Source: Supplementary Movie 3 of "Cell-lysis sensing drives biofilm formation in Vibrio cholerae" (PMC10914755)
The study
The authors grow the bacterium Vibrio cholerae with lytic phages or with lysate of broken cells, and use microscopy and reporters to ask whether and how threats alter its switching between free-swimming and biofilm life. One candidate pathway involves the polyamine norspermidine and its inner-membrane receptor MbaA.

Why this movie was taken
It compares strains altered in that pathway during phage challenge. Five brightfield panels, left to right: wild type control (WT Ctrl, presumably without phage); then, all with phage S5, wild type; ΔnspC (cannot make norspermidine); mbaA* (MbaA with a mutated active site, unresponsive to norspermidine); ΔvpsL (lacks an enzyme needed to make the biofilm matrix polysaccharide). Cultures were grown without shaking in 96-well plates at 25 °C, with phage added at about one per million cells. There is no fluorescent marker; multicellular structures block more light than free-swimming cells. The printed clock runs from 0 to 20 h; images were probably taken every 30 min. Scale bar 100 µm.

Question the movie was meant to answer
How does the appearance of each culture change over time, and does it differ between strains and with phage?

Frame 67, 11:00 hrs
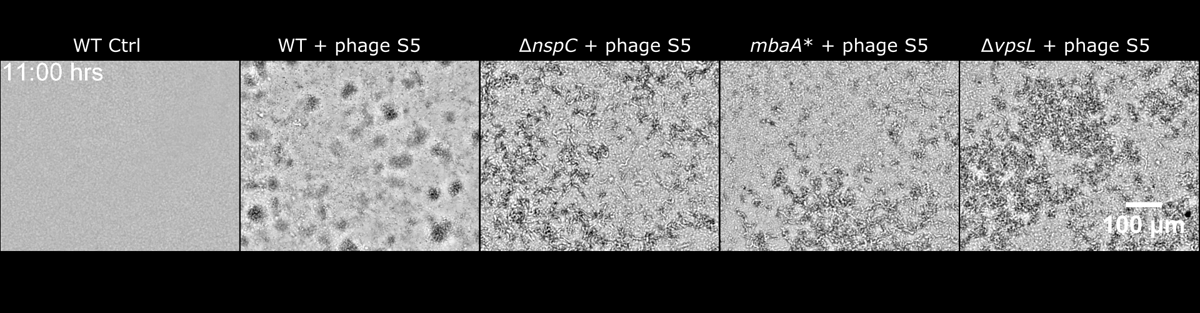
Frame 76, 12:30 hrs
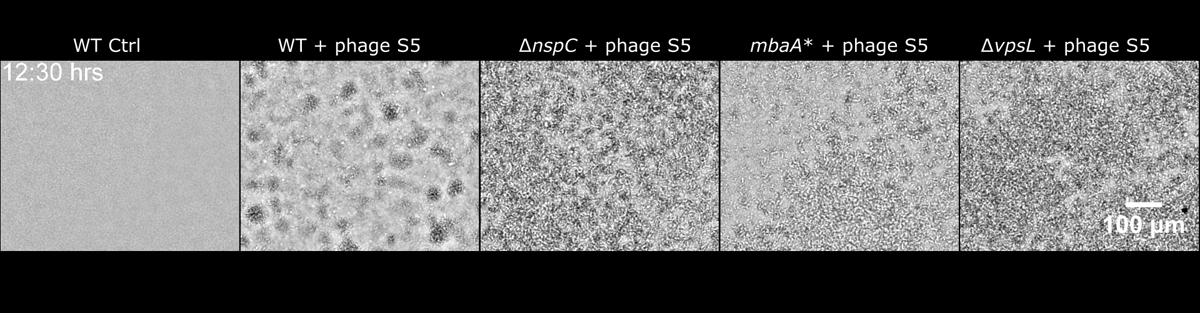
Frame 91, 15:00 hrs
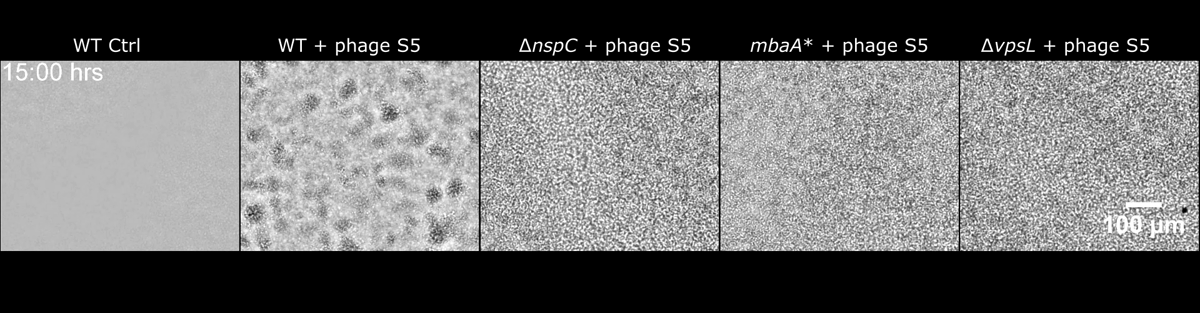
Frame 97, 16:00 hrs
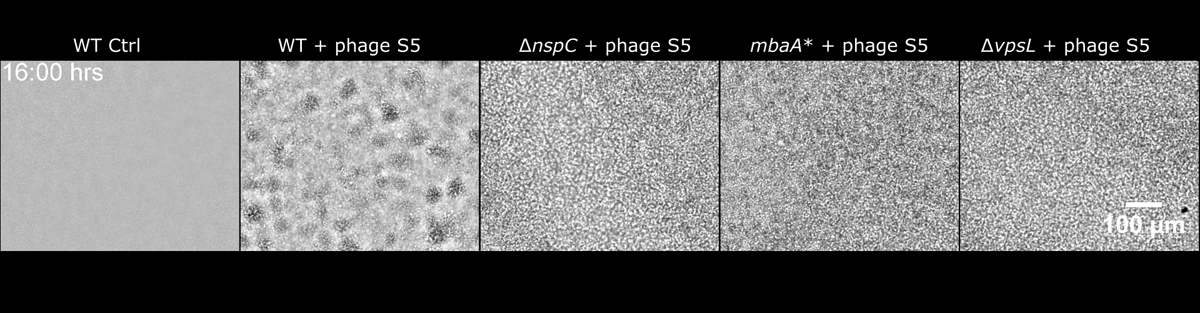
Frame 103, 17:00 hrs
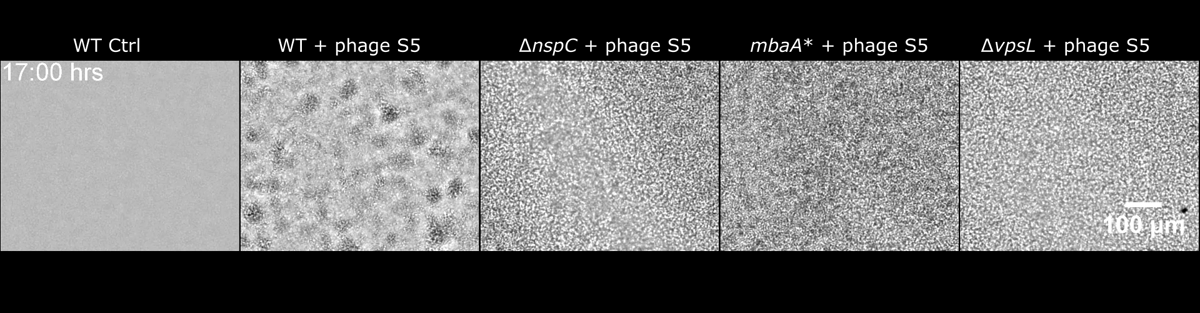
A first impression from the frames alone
Loose overgrowth fills every mutant culture but is absent around wild-type colonies. Seen: between 11:00 and 16:00 all three mutants fill with dense grain, while the spaces between wild-type colonies stay open and the colonies barely enlarge. Inference: simple nutrient exhaustion is an incomplete explanation, since similarly fed mutants keep gaining cover. Wild-type colonies may hold most survivors in an arrested state, consume local resources, or reduce selection for phage-resistant free cells. The biofilm response could therefore trade fast regrowth for staying put.

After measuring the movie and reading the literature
Mutant cultures fill with shifting grain after phage
After a virus kills most of the cells, three of three cholera strains lacking the normal biofilm response fill the view with loose, changing grain while normal bacteria stay in fixed colonies; the authors already report this as clumping, and their growth data show normal bacteria recovering more, so the grain is not a sign of faster regrowth.

When phage S5 kills most of a Vibrio cholerae culture, wild-type survivors build compact colonies, while three of three mutants lacking this response become covered with dense grain. The first reader proposed that mutants regrow fast and wild type trades regrowth for staying put.

What could not be tested comes first: there are no viable counts, no resistance plating, one well per strain, and I did not register drift in the mutant panels.

The contrast is real. Strong-grain coverage goes from under 0.2 at 8 h to 1.0 at 16 h in 3 of 3 mutants, against 0.18 in wild type with phage and none in the control. At 14 h, grain between wild-type colonies is less than half that in any mutant. Thirty tracked colonies hardly widen after 11 h.

Several measurements cut against the finding. Filling begins at 9-10 h. It lasts in only one of three mutants: ΔnspC and ΔvpsL fall to 0.43 and 0.16 by 20 h, while wild-type gaps gain grain, and ΔvpsL ends smoother than those gaps. Mutant structure correlates only 0.07-0.53 between 30-min images, against 0.95-0.98 for wild-type colonies. That suggests no fixed lawn, but swimming cells, drift or focus change would look similar, and free cells in the control also decorrelate. Part of the scale label contaminates the ΔvpsL values.

Grain does not measure cell number: the untreated culture becomes the smoothest panel while its optical density climbs to about 1.1. A fixed outline does not prove arrest: wild-type biofilm looks thicker at 15 h than 10 h in one confocal field, and the one wild-type lysate panel plateaus without phage.

The source paper describes the mutant 'aggregate-like biofilms', says they are absent in wild type, shows them at 15 h and suggests released polymers cause them. Its recovery curves, six replicates per strain, put wild type above all three mutants from about 10 h and several-fold higher at the end. The mutants regrow modestly as they fill, so pure settling is unlikely. The trade-off is contradicted at population level, with the caveat that these were parallel cultures.

Known V. cholerae aggregation without matrix polysaccharide and clumping phage-resistant mutants are both possible mechanisms; neither is tested here. Different selection for resistance remains open.

Fig. 3A excludes these aggregates by a size filter.

Verdict: contrast real and already reported; trade-off not supported. What is unreported is low frame-to-frame correlation and clearing in two of three mutants, each seen once.

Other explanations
1. Reader's trade-off (WT arrested, mutants regrow faster): about 5%. For: WT footprint plateaus after 11 h in 30 tracked colonies. Against: WT bulk signal exceeds 3 of 3 mutants from about 10 h; WT OD keeps rising to 20 h; Movie 1, one field, looks thicker at 15 than 10 h; 1 of 1 WT+lysate panel plateaus without phage (dark area 0.21 at 7.5 h, 0.23 at 9 h, 0.22 at 10.5 h).
2. Phage-resistant free cells bloom mainly in mutants: about 12%. For: regrowth in continued phage contact often selects resistance; a phage-resistant V. cholerae gmd mutant clumps and settles. Against: weak grain without phage in mbaA*+lysate. Resistance is untested, not refuted, and could coexist with the best explanation.
3. Settling of cells or debris without growth: about 8%. For: nothing here tracks where the clumps come from. Against: mutant bulk fluorescence rises over the same hours.
4. Display or focus effect: about 3% for the 11-16 h contrast, since raw-looking Supplementary Fig. 5 also shows it. Much likelier for the late clearing: flattening hides the large dark bands that figure shows in ΔnspC and ΔvpsL.
5. WT gaps hold many free cells that brightfield does not show: compatible with the best explanation, about 20%, not excluded. For: gap grain rises late. Against: some gap grain persists (fine correlation 0.3-0.46), suggesting part is attached.
Remaining probability: undetermined.

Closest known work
Nearest: PMC10914755 (opened; source). Same strains, same aggregates, same movie, plus recovery curves. What is left as new: only the low frame-to-frame correlation and the late clearing in 2 of 3 mutants.
PMC6351105 (opened by keyword): VPS-independent, non-clonal V. cholerae aggregation in liquid, complete within 30 min, quorum-sensing controlled; no phage match among the passages shown, onset 19-22 h, and WT aggregates too.
PMC8609355 (opened by keyword): ΔvpsL aggregation timed by proteases, cell entry helped by flagella; not phage-driven.
PMC8706939 (opened by keyword): phage-resistant gmd V. cholerae auto-aggregates and settles; different phage, genetic cause.
PMC8509860 (opened by keyword): E. coli in spatial refuges survive T4 phenotypically, with relaxed selection for genetic resistance; no biofilm.
PMC9243289 (search opening only): depletion aggregation by P. aeruginosa exopolysaccharides, reversible when polymer falls.

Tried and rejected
Grain as a growth measure: rejected, the untreated culture becomes the smoothest. WT colony area as proof of arrest: rejected, it misses height and a lysate-only panel also plateaus. Saturation: at most 1.3% of pixels >=254, highest in ΔvpsL and partly the scale label. The mbaA*-lysate values in a check included the scale bar and were replaced by a check. The ΔvpsL crop at x=1130 did not fully exclude the label. Drift registration was planned (imported) but never run, so shifting in place and drifting as a layer are not separated.

